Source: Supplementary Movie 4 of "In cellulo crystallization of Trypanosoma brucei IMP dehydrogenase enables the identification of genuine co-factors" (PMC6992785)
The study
The authors make the Trypanosoma brucei enzyme IMPDH in Sf9 insect cells using recombinant baculovirus. The enzyme forms needle-shaped crystals in the cells. They follow crystal growth, ask in which cell compartment the crystals lie, and use isolated crystals for X-ray structure determination.

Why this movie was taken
It is part of the work on crystal location. TbIMPDH carries a C-terminal SKL motif, a peroxisomal targeting signal. Sf9 cells were co-infected with viruses for TbIMPDH and for EGFP-SKL, a green fluorescent protein with the same type of signal, and imaged 8 days later. Left: DIC (transmitted light). Right: EGFP-SKL fluorescence, displayed in yellow; the paper identifies local spots of enrichment as peroxisomes. Hypotonic buffer, used to permeabilise the plasma membrane, is added at 0 s. The printed clock runs from 0 to 295 s over 60 frames, about 5 s apart. Scale bar 15 µm.

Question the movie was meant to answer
How do the cells and the EGFP-SKL signal in their different regions, including the crystal, behave after hypotonic buffer is added?

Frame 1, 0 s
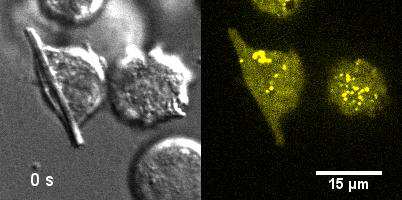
These Sf9 cells are each a test of where an SKL-tagged protein ends up. In eukaryotes generally, the receptor PEX5 binds the C-terminal SKL in the cytosol and carries folded (PMC9795577), even oligomeric (PMC4680570), cargo into peroxisomes. EGFP-SKL has followed that route only in part: bright puncta mark peroxisomes, while a dimmer pool fills the cell body, probably because baculovirus-driven expression exceeds import capacity.

In the left cell, TbIMPDH has assembled into a needle nearly 30 µm long, longer than the cell is wide. The cell is drawn into a spindle along it, and the plasma membrane appears tented toward the needle ends. EGFP-SKL reaches both tips at about two-thirds of its brightness in the cell body, so the signal could come from a thin cytosolic sleeve, a peroxisomal envelope, or EGFP-SKL inside the crystal, either bound or free in its solvent channels. Its peroxisomes include a large cluster beside the upper needle; the rounder, ruffled neighbour has scattered puncta and no obvious needle. The cell below lacks detectable EGFP-SKL, so probably does not express it.

Hypotonic buffer should drive water in and permeabilise the plasma membrane. Freely soluble EGFP-SKL would then escape, whereas enclosed or bound protein should stay. At 0 s the fluorescent cells still hold their diffuse pool, so their plasma membranes are not yet detectably leaky.

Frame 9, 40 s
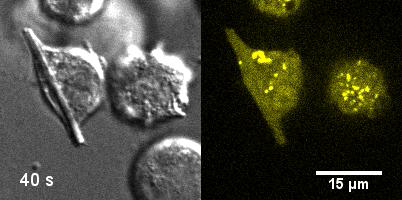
The plasma membranes of both EGFP-SKL cells are still holding 40 s after buffer addition. The diffuse pool keeps about its starting brightness in the cell bodies and along the needle. In cytoplasm generally, free GFP crosses a cell this size within seconds, so an open membrane should already have dimmed it. Slow diffusion is therefore an unlikely reason for the retention.

Neither cell has swollen detectably: the spindle cell stays tented over its needle, and its neighbour keeps its ruffles, a membrane reserve that could unfold as water enters. The needle, however, is pivoting slowly inside its cell: the upper tip has swung outward by nearly half a micrometre and the lower tip slightly the other way, while the cytoplasm beside it stays put. EGFP-SKL moves with the tips. The cause is unclear; membrane tension at the tips or slight shape change could turn it. Probably the buffer is still mixing in around the cells, or water entry is so far too small to stretch the membrane. The peroxisomes also stay bright and nearly in place, so they are neither leaking nor being moved far.

With the cytosolic pool still present, the EGFP-SKL at the needle tips cannot yet be assigned to a cytosolic sleeve, an envelope or the crystal itself.

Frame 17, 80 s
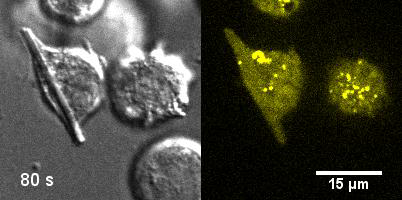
The plasma membranes still hold at 80 s, with no detectable hypotonic response. The diffuse EGFP-SKL remains close to its 40 s level in the spindle cell, along its needle and in the ruffled neighbour. The spindle cell is no rounder, and the neighbour has not unfolded its ruffles. Either little water has entered, perhaps because the buffer is still reaching the cells, or the cells are offsetting the influx by losing ions and other solutes, as many animal cells do. This movie cannot separate the two.

The TbIMPDH needle keeps pivoting: its upper tip is now about 0.7 µm outward of its starting place, with the lower tip turned the opposite way about a still middle. The peroxisomes shift only slightly and the large cluster stays beside the needle, so they are probably confined by surrounding cytoplasm that has not yet been diluted or disrupted.

This quiet period also serves as a control: repeated imaging has barely bleached the diffuse pool, so an abrupt later loss would point to leakage. The needle-associated signal still cannot be separated from the cytosolic pool.

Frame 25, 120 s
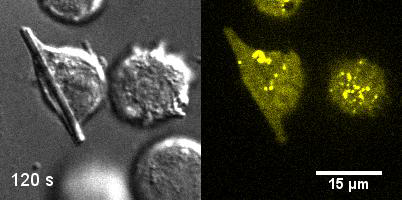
The plasma membranes still hold two minutes after buffer addition: EGFP-SKL stays diffuse through both cell bodies and out to both needle tips, with no stepwise loss. The spindle cell has not swollen measurably. Its free side, away from the needle, stays within about a tenth of a micrometre of where it was at the start, and the neighbour keeps its ruffles, so it probably still has membrane in reserve. The needle has almost stopped pivoting, its upper tip now resting some 0.8 µm outward of its starting place, so the tented membrane has followed a slow movement of the rigid crystal without tearing.

Between 115 and 120 s, an out-of-focus body, probably a floating cell, leaves the space above these cells and another appears below them. The fluid is therefore probably moving, which fits buffer still mixing, though it does not prove that a fresh dose arrived. The peroxisomes keep their arrangement, so the cytoplasm around them remains intact.

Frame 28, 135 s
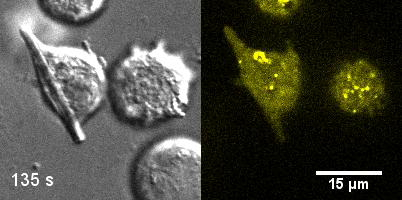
The plasma membranes are still closed at 135 s: diffuse EGFP-SKL stays near its 120 s level in the spindle cell and dims only modestly in its neighbour, and neither cell shows hypotonic rounding.

Several peroxisomes seem to vanish from both cells between 125 and 130 s, but the simultaneous change and altered needle contrast point to a focus shift, not rupture. The neighbour's slightly smaller, dimmer profile fits the same shift. In this slice the large cluster beside the needle resolves into a ring with a dim centre. It could be peroxisomes packed around another structure, or one enlarged organelle with a dim interior; the movie does not decide.

The diffuse pool also appears in a small projection on the free side, matching the finger seen in DIC, as expected for soluble protein filling continuous cytoplasm. The lower needle end falls to about half its earlier brightness while the upper end remains clear, probably because the needle lies tilted through the slice. Its EGFP-SKL therefore still cannot be assigned.

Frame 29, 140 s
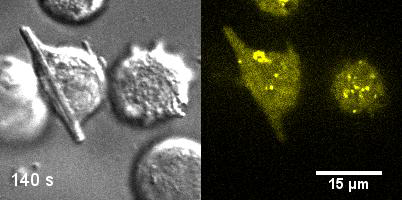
Neither EGFP-SKL cell has opened by 140 s. The diffuse pool stays near its 135 s level through both cell bodies and out along the needle, and the spindle cell keeps its tented outline and small surface projection, so there is still no clear sign of swelling or lysis.

What changed is outside them: a large, out-of-focus cell now lies beside the needle, where 5 s earlier there was none, only a blurred body over the needle's upper tip. Sf9 cells do not swim, so it was probably carried by moving fluid or was settling, which again fits a bath still being stirred by the buffer addition. A faint EGFP-SKL haze accompanies it, so it probably also expresses the protein but lies above the focal plane. The spindle cell and its needle are not visibly displaced, so the cell is probably well anchored.

The peroxisomes keep their positions. The dim centre of the large cluster is less distinct now, probably a small focus or position change, so its ring form remains uncertain.

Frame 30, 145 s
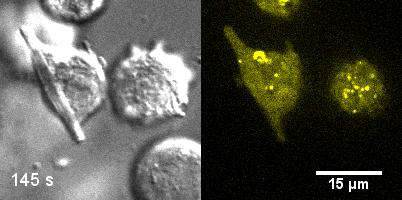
The plasma membranes of both EGFP-SKL cells remain closed at 145 s, with the diffuse pool still filling the cell bodies and reaching both needle tips at about its 140 s level. The spindle cell keeps its outline and small projection, and the neighbour its ruffles, so neither shows a hypotonic response.

The out-of-focus cell beside the needle is gone, and a similar body now overlies the needle's upper end. If it is the same cell, it travelled roughly 15 µm sideways in 5 s. Settling alone would not do that, so moving fluid is now the better explanation. The spindle cell stays put, consistent with firm anchorage. The altered DIC contrast along its needle and upper edge comes from the overlying body, not from crystal dissolution or membrane damage.

The peroxisomes hold position, and the large cluster again shows a dim centre, so its ring form is probably real and only intermittently resolved.

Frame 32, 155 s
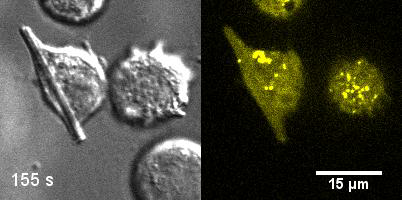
The plasma membranes of both EGFP-SKL cells are still closed at 155 s. The diffuse pool fills the cell bodies and both needle ends at no less than its 145 s level, and neither cell has rounded up.

Several peroxisomes reappear or brighten in both cells at once between 150 and 155 s, while the small projection drops out of the fluorescence. This reverses the change seen at 125 to 130 s and so supports a focus shift over rupture then or new import now. The lower needle end brightens too, as expected for a tilted needle.

With the floating cell gone, the TbIMPDH needle is straight and intact, and a thin margin of cell borders its outer side, so it probably lies within the cell rather than against its surface. No dark stripe marks it in EGFP-SKL, whereas the cell above shows a clear unlabelled hole, perhaps a vacuole. The crystal may therefore hold some EGFP-SKL, but out-of-focus cytosol could also mask an exclusion.

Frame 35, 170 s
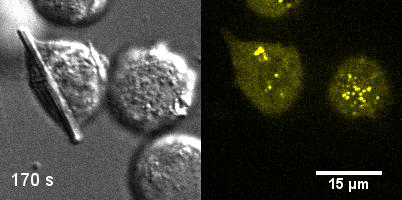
The hypotonic response has now begun: water is entering all four cells in view. After little change at 160 s, the spindle cell starts to fill out at 165 s and is clearly rounder by 170 s. The neighbour enlarges as its ruffles smooth out, probably spending its spare membrane, and the two cells at the edges also spread into the gaps. This shared timing suggests that effective dilution of the bath arrived late.

Diffuse EGFP-SKL falls by roughly 40% in the spindle cell and 30% in its neighbour, yet still ends at sharp cell borders. Because the cells dim together while they enlarge, dilution by incoming water probably explains much of this; a focus change or early leakage could add to it.

The needle tips respond first: at 165 s they have lost over a third of their EGFP-SKL, the cell body only about an eighth, and by 170 s the lower tip is dark. The TbIMPDH needle itself stays straight. Cytoplasm probably withdrew from the tented tips as the cell rounded, which favours a cytosolic sleeve; EGFP-SKL moving freely through the crystal's solvent channels would also drain, so only tightly held protein is disfavoured. Diffuse signal also bulges past the needle's outer side, supporting an intracellular crystal. Peroxisomes remain bright; missing spots may be out of focus.

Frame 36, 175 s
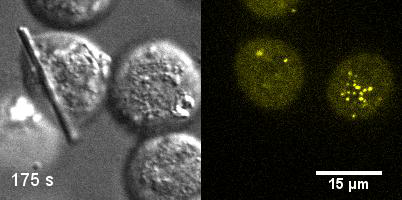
Water keeps entering, and the spindle cell finishes changing from a tented shape to a nearly round one within 5 s. Its upper membrane bows outward over a smooth, granule-poor zone, probably diluted cytoplasm where swelling has pushed the membrane away from the organelle-rich interior. The neighbour has lost most of its remaining ruffles and become rounder and larger, as expected if it is spending its membrane reserve.

The TbIMPDH needle stays straight and its ends now project beyond the rounded cell body, while the last EGFP-SKL at its upper tip has gone. This fits cytoplasm leaving the tips, though a focus change may add to the loss. The exposed ends could be bare or tightly sheathed in membrane. Diffuse EGFP-SKL drops by about another quarter in the spindle cell and a fifth in its neighbour, and is now less than half its 160 s level in the spindle cell. Both cells still end at sharp borders and fade in parallel as they swell, so dilution remains the better explanation than a wide opening.

In the spindle cell the large peroxisome cluster dims and other spots disappear as one appears, while the neighbour's stay bright. Rounding has probably moved peroxisomes through the focal plane, but rupture of some is not excluded.

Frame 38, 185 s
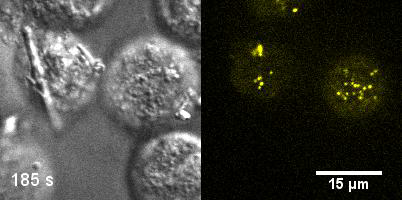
The spindle cell's swollen plasma membrane is now giving way. Within 10 s it loses about three-quarters of the diffuse EGFP-SKL left at 175 s, and its smooth bowed margin collapses onto granular contents. At 180 s a faint EGFP-SKL haze spreads through the fluid around and between the cells, then thins by 185 s, as expected for protein escaping into the bath. Until 175 s the cells had dimmed in parallel; now they part, the upper cell losing less and the neighbour least. Bleaching cannot explain this, and focus loss alone cannot either, because peroxisomes stay bright. The large cluster's recovery makes its 175 s dimming mostly a focus effect. A granular patch appears beyond the upper needle tip and may be spilled contents, though drifting debris would look the same.

The TbIMPDH needle breaks too. By 180 s it is kinked near its middle, with splinters on its outer side, and its ends no longer project clearly. Probably the rounding cell squeezed it end to end, which favours membrane-sheathed tips over bare ones. By 185 s the pieces lie straighter and a tip projects again, as if lysis had released the load.

No EGFP-SKL line marks the needle, arguing against strong retention by the crystal. An envelope that ruptured with the needle remains possible.

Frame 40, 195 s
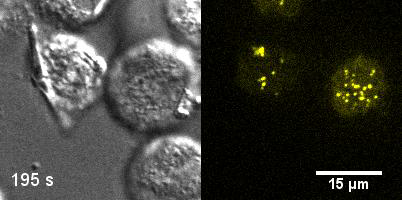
The two EGFP-SKL cells are now in different states. The spindle cell is an open, collapsing remnant: its granular contents pull into a more compact mass, while its diffuse EGFP-SKL stays at the low level reached by 185 s. The neighbour remains swollen, and its diffuse pool is about a third brighter than at 185 s. New synthesis could not do that so quickly, so a focus change probably explains it, perhaps with water beginning to leave and concentrate the protein. Either way its membrane still retains protein.

The TbIMPDH needle bends again at its break as the lower half swings inward, leaving the splinters outside the angle. A tapering web joins its lower end to the cell body, so remnant membrane or cortex probably still sheathes the tip and pulls on it as the cell shrinks.

Peroxisomes in the leaky cell stay bright and grouped, so their membranes survive and residual cytoplasm still tethers them. The broken needle still carries no EGFP-SKL line, again arguing against strong retention by the crystal.

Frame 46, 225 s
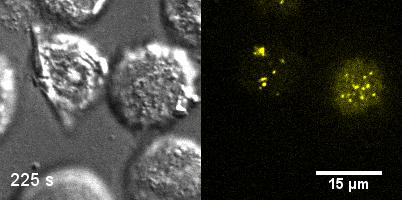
The neighbour's surface is now changing while its plasma membrane still retains protein. By 200 s its smooth, swollen margin becomes knobbly, and by 210 s the cell is clearly smaller, staying so at 225 s. It has probably lost some water, letting spare membrane fold or bleb where it is loosely held by the cortex; a volume decrease after swelling is common in animal cells. Diffuse EGFP-SKL brightens until about 205 s, which fits concentration, and remains at least as bright as at 195 s, arguing against a lasting large tear; a brief resealed one is possible.

Several of its peroxisomes fade gradually after 200 s. They may have moved out of focus as the cell changed shape, or some may be leaking into the still-closed cytosol. A focus shift of the whole field is less likely, because the spindle cell's spots stay bright.

That cell has settled into a stable remnant. Its contents, bent TbIMPDH needle and tethered peroxisomes hardly move while floating cells drift in nearby, so it remains anchored. The needle carries no EGFP-SKL line 40 s after the main leak, further weakening strong retention by the crystal.

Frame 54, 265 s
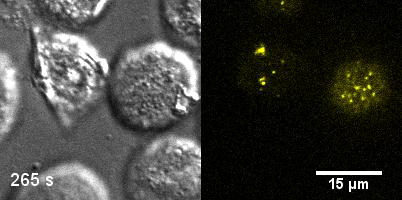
The neighbour is rounding out again. From about 240 s its knobbly margin smooths as the knobs flatten into a nearly continuous rim, and by 265 s the cell looks slightly fuller. Water has probably re-entered and pulled the loose folds taut, though a weakening hold of the cortex on the membrane could also smooth it. Diffuse EGFP-SKL still fills it, perhaps slightly dimmer, which mild dilution could explain, so there is no sudden leak. Its peroxisomes persist, and a few faint spots are clearer again, which favours focus over leakage for the fading I noted at 225 s.

In the open spindle cell, a smooth, thin web gradually widens between the lower TbIMPDH needle end and the cell body, turning a narrow finger into a broad triangle. Remnant membrane is probably lifting off the granular contents, perhaps as trapped macromolecules draw in water. This supports a membrane-sheathed tip. Diffuse EGFP-SKL does not return, peroxisomes stay bright, and the broken needle remains unlabelled.

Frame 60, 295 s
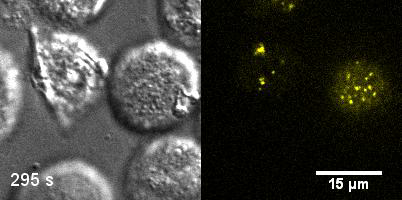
The system ends with its two contrasting outcomes intact. The neighbour's plasma membrane still holds its diffuse EGFP-SKL, and the cell is slightly fuller and smoother than at 265 s, so it is probably still taking up water slowly and has yet to reach its breaking tension. The spindle cell is a stable, anchored remnant: its web has stopped widening and the bent TbIMPDH needle persists.

About 110 s after that cell opened, its brightest peroxisomes have hardly dimmed while its cytosolic pool has not returned. Their membranes therefore survived a shock that opened the plasma membrane, or they hold cargo too firmly to lose it. A few fainter spots have dimmed, so slow loss from some, bleaching or drift out of focus is possible.

The needle still carries no EGFP-SKL line, so most of the signal along it at the start was probably free to leave: cytosolic protein in a sleeve, or EGFP-SKL diffusing through the crystal's solvent channels, rather than protein bound in the crystal or sealed in an intact envelope. An envelope lost before or during breakage, or one that never imported EGFP-SKL, remains possible, so this movie favours a cytosolic crystal without proving it.

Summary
These Sf9 cells share EGFP-SKL between a diffuse cytosolic pool and bright peroxisomes, while one also houses a TbIMPDH needle that draws it into a spindle. For about 160 s the plasma membranes held; the needle pivoted slowly, its upper tip by about 0.8 µm, without tearing its cell. Floating cells moving past suggest the bath was still mixing. At 165–175 s water entered several cells together: the needle tips lost EGFP-SKL first, the spindle cell rounded, its neighbour smoothed its ruffles, and diffuse signal fell in parallel in all three fluorescent cells, probably largely by dilution. At 175–185 s they diverged: the spindle cell lost most of what remained, a haze of EGFP-SKL appeared outside the cells at 180 s, and the needle bent and splintered. By 195 s that cell was a collapsing, anchored remnant that kept bright peroxisomes. The partly visible cell above also lost most of its diffuse pool but kept some spots. The neighbour shrank and became knobbly from about 200 s, brightening as it did so, and smoothed again after 240 s. Though dimmer than before swelling, it still held diffuse EGFP-SKL and peroxisomes at 295 s.

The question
The movie answers this partly. Cell behaviour is clear: swelling from 165 s, opening of the spindle cell at 175–185 s, and retention by the neighbour to 295 s. In the opened cell about nine-tenths of the diffuse EGFP-SKL is gone by 185 s, through dilution and then leakage, while its brightest peroxisomes keep theirs (195 to 295 s). At the start the needle shows no dark stripe, so the crystal volume may contain EGFP-SKL, though out-of-focus cytosol could mask an exclusion. That signal leaves with rounding and lysis, and no labelled needle remains at 195 or 295 s. It therefore behaves like freely moving protein, in a cytosolic sleeve or in the crystal's solvent channels, which some protein crystals have wide enough for guest proteins (PMC8025882). This argues against tight binding or an intact, EGFP-filled envelope. The crystal's compartment is not proven here: an envelope could have ruptured with the needle or never imported EGFP-SKL, and this is one cell with focus shifts. A later study reports IMPDH crystals in the cytosol with or without a peroxisomal signal (PMC10894269).

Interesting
First, the needle kinked by 180 s, as its cell rounded and leaked. Membrane or cortex sheathing the tips may have loaded it end to end. The break is clear, its cause moderately likely: in Supplementary Movie 2 a living cell rounds up within about a minute as its crystal breaks, without buffer addition. A membrane dye, and actin disruption before the shock, would test it; existing cracks or stress from the changing solution are alternatives.

Second, the crystal cell opened while its neighbour survived. The crystal may consume spare membrane or concentrate tension, but confidence is low: the cell above leaked without a visible needle, and infection stage may differ. Lysis times in many cells, with and without crystals, measured with a dye that enters leaky cells, would test this.

Third, the crystal cell's peroxisomes form a large cluster, sometimes ring-like (135 s), that survives lysis, although less of it is in focus afterwards. It could be tethered organelles around another structure or one enlarged organelle. The cluster is clear, its architecture uncertain. Electron tomography with a peroxisomal membrane marker would decide, and non-crystallising TbIMPDH would test whether crystals promote it.

